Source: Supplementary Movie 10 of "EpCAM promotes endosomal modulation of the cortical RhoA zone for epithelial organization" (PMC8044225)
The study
The authors use single human intestinal epithelial Caco2 cells, with or without the epithelial membrane protein EpCAM, to ask how EpCAM relates to actomyosin organisation, RhoA signalling, cell spreading and cell shape. RhoA is a small GTPase that is active when loaded with GTP.

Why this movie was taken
It is a close-up of a small region of a control cell (shNT, non-target shRNA, EpCAM present), used to follow two markers together. Red is AHPH-mCherry, a location biosensor derived from anillin that binds GTP-loaded (active) RhoA. Green is EHD1-GFP, which labels compartments carrying EHD1, a protein of the fast endocytic recycling pathway involved in scission of tubular endosomes. Pixels with both signals look yellow to orange. Single panel, live spinning-disc confocal imaging with a 100x objective, one image per second for 15 s; the printed clock runs from 00:00 to 00:15 (min:s). Scale bar 4 µm.

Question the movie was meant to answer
In a control cell, how do the active-RhoA probe and the EHD1 compartments move relative to each other, and if they meet, for how long?

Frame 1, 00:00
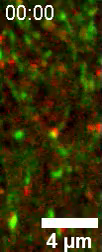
In this control Caco2 cell, two membrane-associated systems share a crowded patch of cytoplasm: RhoA signalling, which drives actomyosin contraction, and endocytic recycling, which returns internalised membrane and proteins to the surface. The whole-cell recording of the same cell places this patch in a broad arm, between a dense cluster of EHD1 tubules at the cell centre and the arm's tip. RhoA carries a lipid tail and signals from membranes while GTP-loaded; AHPH binds that form, so its local enrichment reports where active RhoA sits. EHD1 is a membrane-remodelling ATPase that, in reconstitution work, assembles on narrow membrane tubes and can cut them (PMC6281616). The experiment asks whether active RhoA and these compartments travel together, touch briefly or stay apart, with EpCAM present.

At the start, EHD1 occupies discrete compartments, some round and others elongated or bent, the longest about 2 µm and nearer the tip, as expected for a mix of vesicles and short tubules. Active RhoA is concentrated in small clusters above a diffuse AHPH background, probably largely unbound probe. Most compartments and clusters are separate, but near the centre an AHPH cluster caps one EHD1 compartment and the signals overlap at their border. Lower down, another cluster abuts the tip of an elongated compartment, and a bright EHD1 body carries some AHPH at one end. Whether these are real attachments or chance neighbours closer than the optics can resolve will depend on whether they move together.

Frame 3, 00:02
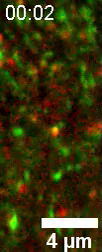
Active RhoA and EHD1 stay together at the central site for these two seconds, and their contact becomes closer. The EHD1 compartment moves about 0.4 µm past an AHPH cluster that shifts only about 0.1 µm, so active RhoA passes from one side of the compartment to the other and now overlaps most of it. They have not parted, which is compatible with a tether or a shared membrane, but a slow pass-by would look the same so far. The pair may also be rotating, and movement between the two colour exposures could exaggerate the reversal.

Near the lower edge, a separate bright AHPH cluster moves about 1 µm toward the tip of the cell arm without obvious EHD1, so active RhoA is also in transit on its own, probably on a vesicle.

The lower-left contact is looser: its AHPH cluster moves about 0.4 µm, leaving the tip of the elongated EHD1 compartment, and now lies against a fainter EHD1 structure. Active RhoA may be changing partners there, or it may be on a carrier with little EHD1.

Association is selective, since several bright EHD1 compartments, including the round one level with the central pair, still carry no obvious AHPH.

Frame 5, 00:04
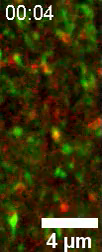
Active RhoA and EHD1 remain coupled at the central site through a further two seconds. The pair shifts about 0.25 µm toward the round EHD1 compartment below it, and both signals move together, still overlapping and slightly offset. Co-movement strengthens the case for a shared membrane or a tether, although so short a step could be local jostling as easily as motor-driven transport.

At the lower-left contact, the AHPH cluster now overlaps the fainter EHD1 structure more fully but is dimmer. That fits a change of partner, with less active RhoA or probe there, although a small focus shift could also dim it.

Below the centre, an EHD1 compartment without obvious AHPH resolves into two lobes by 00:03, about 0.4 µm apart and still touching at 00:04. This may be EHD1-assisted scission in progress, or two neighbours that had overlapped. The travelling AHPH cluster near the lower edge almost halts, moving only about 0.3 µm with little EHD1, as a motor-driven carrier does when it pauses.

Nearer the tip, a new AHPH patch roughly doubles in brightness within the last second beside weak EHD1 signal. Active RhoA may have arrived or been switched on there, or membrane carrying it may have moved into focus.

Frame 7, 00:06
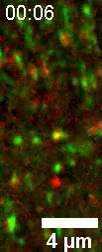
Active RhoA resumes its directed transport. The bright AHPH cluster that had paused near the lower edge travels about 1.9 µm farther toward the tip of the cell arm, away from the EHD1 cluster at the cell centre, covering roughly 0.7 µm in the first second and 1.2 µm in the next. That speed, persistence and stop-and-go motion suggest a motor-driven carrier, probably on microtubules, although no tracks are labelled. Around 00:05 a faint EHD1 structure lies at its edge, hardly above background, and by 00:06 the carrier has no visible EHD1, so any contact lasts about a second or less. It ends about 1 µm from a bright EHD1 compartment, but has not met it.

The central pair stays associated to 00:06. Its signals overlap more fully, and its EHD1 side extends sideways, perhaps as a tubule or an overlapping neighbour. At the lower-left contact, AHPH and EHD1 shift together by about 0.5 µm, strengthening the case for a real attachment. Nearer the tip, EHD1 strengthens under the AHPH patch, so the two markers now coincide there as well.

The two-lobed EHD1 compartment is a single round body by 00:05, so my earlier scission suggestion is weakened; one lobe may have merged, moved behind the other or left focus.

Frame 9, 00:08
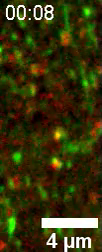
The travelling active-RhoA carrier now reaches the bright EHD1 compartment ahead of it and probably docks. It slows to about 0.6 µm per second, half its last speed, and by 00:07 lies against the compartment, which has broadened. By 00:08 the two signals largely overlap, with a rim of AHPH still on the side it came from. Tethering or the start of fusion would explain this, but so would two membranes stacked within the optical resolution. Co-movement after 00:08 would favour attachment.

The central pair remains together, now at eight seconds, but its EHD1 signal fades relative to AHPH. EHD1 may be leaving the membrane, or part of the compartment may be leaving focus. The lower-left pair separates into side-by-side signals about 0.4 µm apart, so that contact is loosening without parting.

EHD1 compartments also travel without obvious active RhoA: a round one level with the central pair moves about 1.2 µm in two seconds, opposite to the AHPH carrier, so movement does not require their association.

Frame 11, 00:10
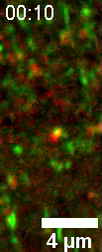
The active-RhoA carrier does not stay docked: it leaves the EHD1 compartment within a second and resumes its run in the same direction. By 00:09 it is about 1.1 µm further on with no obvious EHD1, and by 00:10, after about 0.8 µm more, it abuts the central pair. This corrects my docking suggestion. The contact lasted only one to two seconds, and the EHD1 compartment did not follow, so the carrier probably paused there or passed over it. Any transfer of membrane remains a guess.

The EHD1 left behind resolves into two dimmer bodies about 0.6 µm apart. Scission is possible, but two lobes were already discernible at 00:08, so the departing carrier may simply have unmasked neighbours.

The central pair has now stayed together for ten seconds and its EHD1 signal remains strong, which weakens the idea that EHD1 was leaving. The lower-left pair also persists. Active RhoA thus meets EHD1 membranes both briefly and for longer. Whether the carrier joins the central pair is not yet clear.

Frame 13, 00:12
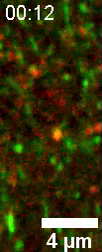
The active-RhoA carrier appears to join the central EHD1-associated pair. After running at about 1 µm per second it nearly stops: its AHPH signal sits about 0.4 µm from the EHD1 centre at 00:10, closer still at 00:11, and by 00:12 both markers form one compact body with more AHPH signal than the pair had alone. Capture by a tether or fusion would explain the arrest, though stacked membranes could look the same. The EHD1 signal is weaker relative to AHPH, so AHPH-bearing membrane may have been added or EHD1 lost. The original association has now lasted twelve seconds.

The lower-left pair comes apart: EHD1 is hardly visible beside its AHPH from 00:11, so its partner has left, lost EHD1 or gone out of focus after about ten seconds. Nearer the tip, active RhoA also fades from the patch that had coincided with EHD1 since about 00:05, with a smaller fall in EHD1.

Below the lower-left pair, the bright EHD1 body lengthens from roughly 1.1 to 1.7 µm at 00:11 and is already back to about 1.4 µm at 00:12, with AHPH at one tip. Membrane may be drawn briefly into a tubule, or a tilted one may swing through focus.

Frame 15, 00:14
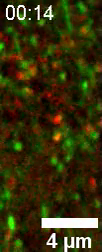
Active RhoA leaves the central EHD1 site again, so the carrier's arrest was not lasting capture. By 00:13 the compact body has stretched to about 1.4 µm, with EHD1 mostly at the trailing end; by 00:14 an AHPH-rich cluster lies about 1.2 µm from a smaller body carrying both markers. The leaving cluster continues in the carrier's earlier direction at roughly 0.5 µm per second, so it is probably the same carrier after a stay of about two to three seconds. A motor pulling joined membrane apart, perhaps with EHD1-assisted scission, would also give stretching then separation, but two overlapping bodies parting would look alike. The body left behind hardly moves, and its association has lasted fourteen seconds.

On the bright EHD1 body at lower left, AHPH shifts from one tip, along the side, to the opposite end within two seconds, as if active RhoA slid past it. The body shortens back to about 1.1 µm, so my tubule suggestion is weakened.

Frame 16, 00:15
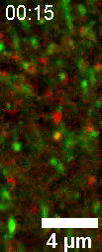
The central site keeps its active RhoA after the carrier has gone: the remaining body, still carrying overlapping AHPH and EHD1, moves only about 0.1 µm, so its association spans the whole fifteen seconds. The departed AHPH-rich cluster nearly stops, shifting about 0.1 µm and staying about 1.3 µm away with little EHD1. It may have paused on its track or met an obstacle; no visible bridge joins the two.

Elsewhere contacts break up within this second. In the upper-left group, one AHPH cluster disappears from beside its EHD1 neighbours and the mixed signal fades; a cluster about 1.1 µm away could be the same one, or it left focus. AHPH is also lost from the end of the bright lower-left EHD1 body, as expected if it was sliding past.

Active RhoA thus meets EHD1 compartments repeatedly, mostly for a few seconds, with a few longer pairings. Whether EHD1 membranes deliver, receive or merely neighbour active RhoA cannot be settled here.

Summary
Active RhoA, which promotes actomyosin contraction, and EHD1 recycling membranes share this arm of the cell as two moving populations that repeatedly meet. A central AHPH-EHD1 pair is associated at 00:00 and still overlaps at 00:15, despite changing its internal arrangement and signal ratio. A lower-left pair lasts about ten seconds, until EHD1 becomes hardly visible beside AHPH from 00:11. Nearer the tip, an AHPH patch appears at 00:04, coincides with EHD1 from about 00:05 and fades by 00:12.

An AHPH-rich carrier runs toward the arm's tip, away from the EHD1 tubule cluster at the cell centre. It is already moving at 00:00, nearly pauses at 00:02 to 00:04, then runs at roughly 0.6 to 1.2 µm per second, probably motor-driven. It overlaps a bright EHD1 compartment at 00:07 to 00:08 and continues without it. It reaches the central pair by 00:10, coincides with it at 00:12, separates by 00:14 and nearly stops about 1.3 µm away at 00:15, with little EHD1.

Other EHD1 compartments move without obvious AHPH, so association is selective. EHD1 can cut narrow membrane tubes in reconstitution (PMC6281616), so membrane exchange or scission is plausible, but neither is demonstrated here.

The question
The movie answers partly. Active RhoA and EHD1 compartments move partly independently but meet repeatedly. Some contacts last about one to three seconds: the carrier's encounters at 00:07 to 00:08 and roughly 00:10 to 00:13 show this. Longer association also occurs, for about seven to ten seconds at two sites and throughout at the centre.

These meetings are not all chance. In every frame the two signals correlate (about 0.2 to 0.4), whereas displacing one against the other gives about zero. The whole-cell recording of the same cell (Supplementary Movie 9) goes further: the central pair already carries both markers twelve seconds before this close-up, both markers relocate about 2 µm to the central site in the two seconds before 00:00, and they remain together afterwards to the end of that one-minute record. Shared transport over that distance favours a common carrier or firm attachment for this pair. The brief meetings remain open to chance crossing, since two-colour overlap at optical resolution cannot separate attachment from close apposition. One region of one control cell cannot show EpCAM's role.

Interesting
First, the carrier passes from one EHD1 site to another and slows at the second; the whole-cell record shows AHPH lingering within about 2 µm of the central pair for the next twelve seconds, probably the same carrier. EHD1 sites may be stations for RhoA-bearing membrane; the itinerary is fairly clear, the function a guess. Microtubule depolymerisation, EHD1 depletion and comparison of encounters with randomised tracks would test it.

Second, the AHPH patch nearer the tip sits at the end of a thin EHD1 tubule, strongest at 00:04 to 00:08; by 00:12 the patch is weaker while the tubule persists. Active RhoA may mark a tubule end before release, or the patch may lie nearby. Confidence is low; fast super-resolution with a membrane dye and scission-defective EHD1 would help.

Third, EHD1 at the central body rises until 00:06 to 00:07 and falls by about half by 00:14, far more than the field dims, so the body looks more AHPH-rich at the end. Its EHD1 was about as weak before the close-up began, so this is probably a passing gain, from recruited EHD1 or an overlapping neighbour, rather than steady loss. AHPH is near the top of the display range, so extra RhoA activity cannot be judged. Confidence is moderate for the change, low for its cause. Unsaturated ratiometric imaging with a RhoA-binding-deficient AHPH control could separate these.

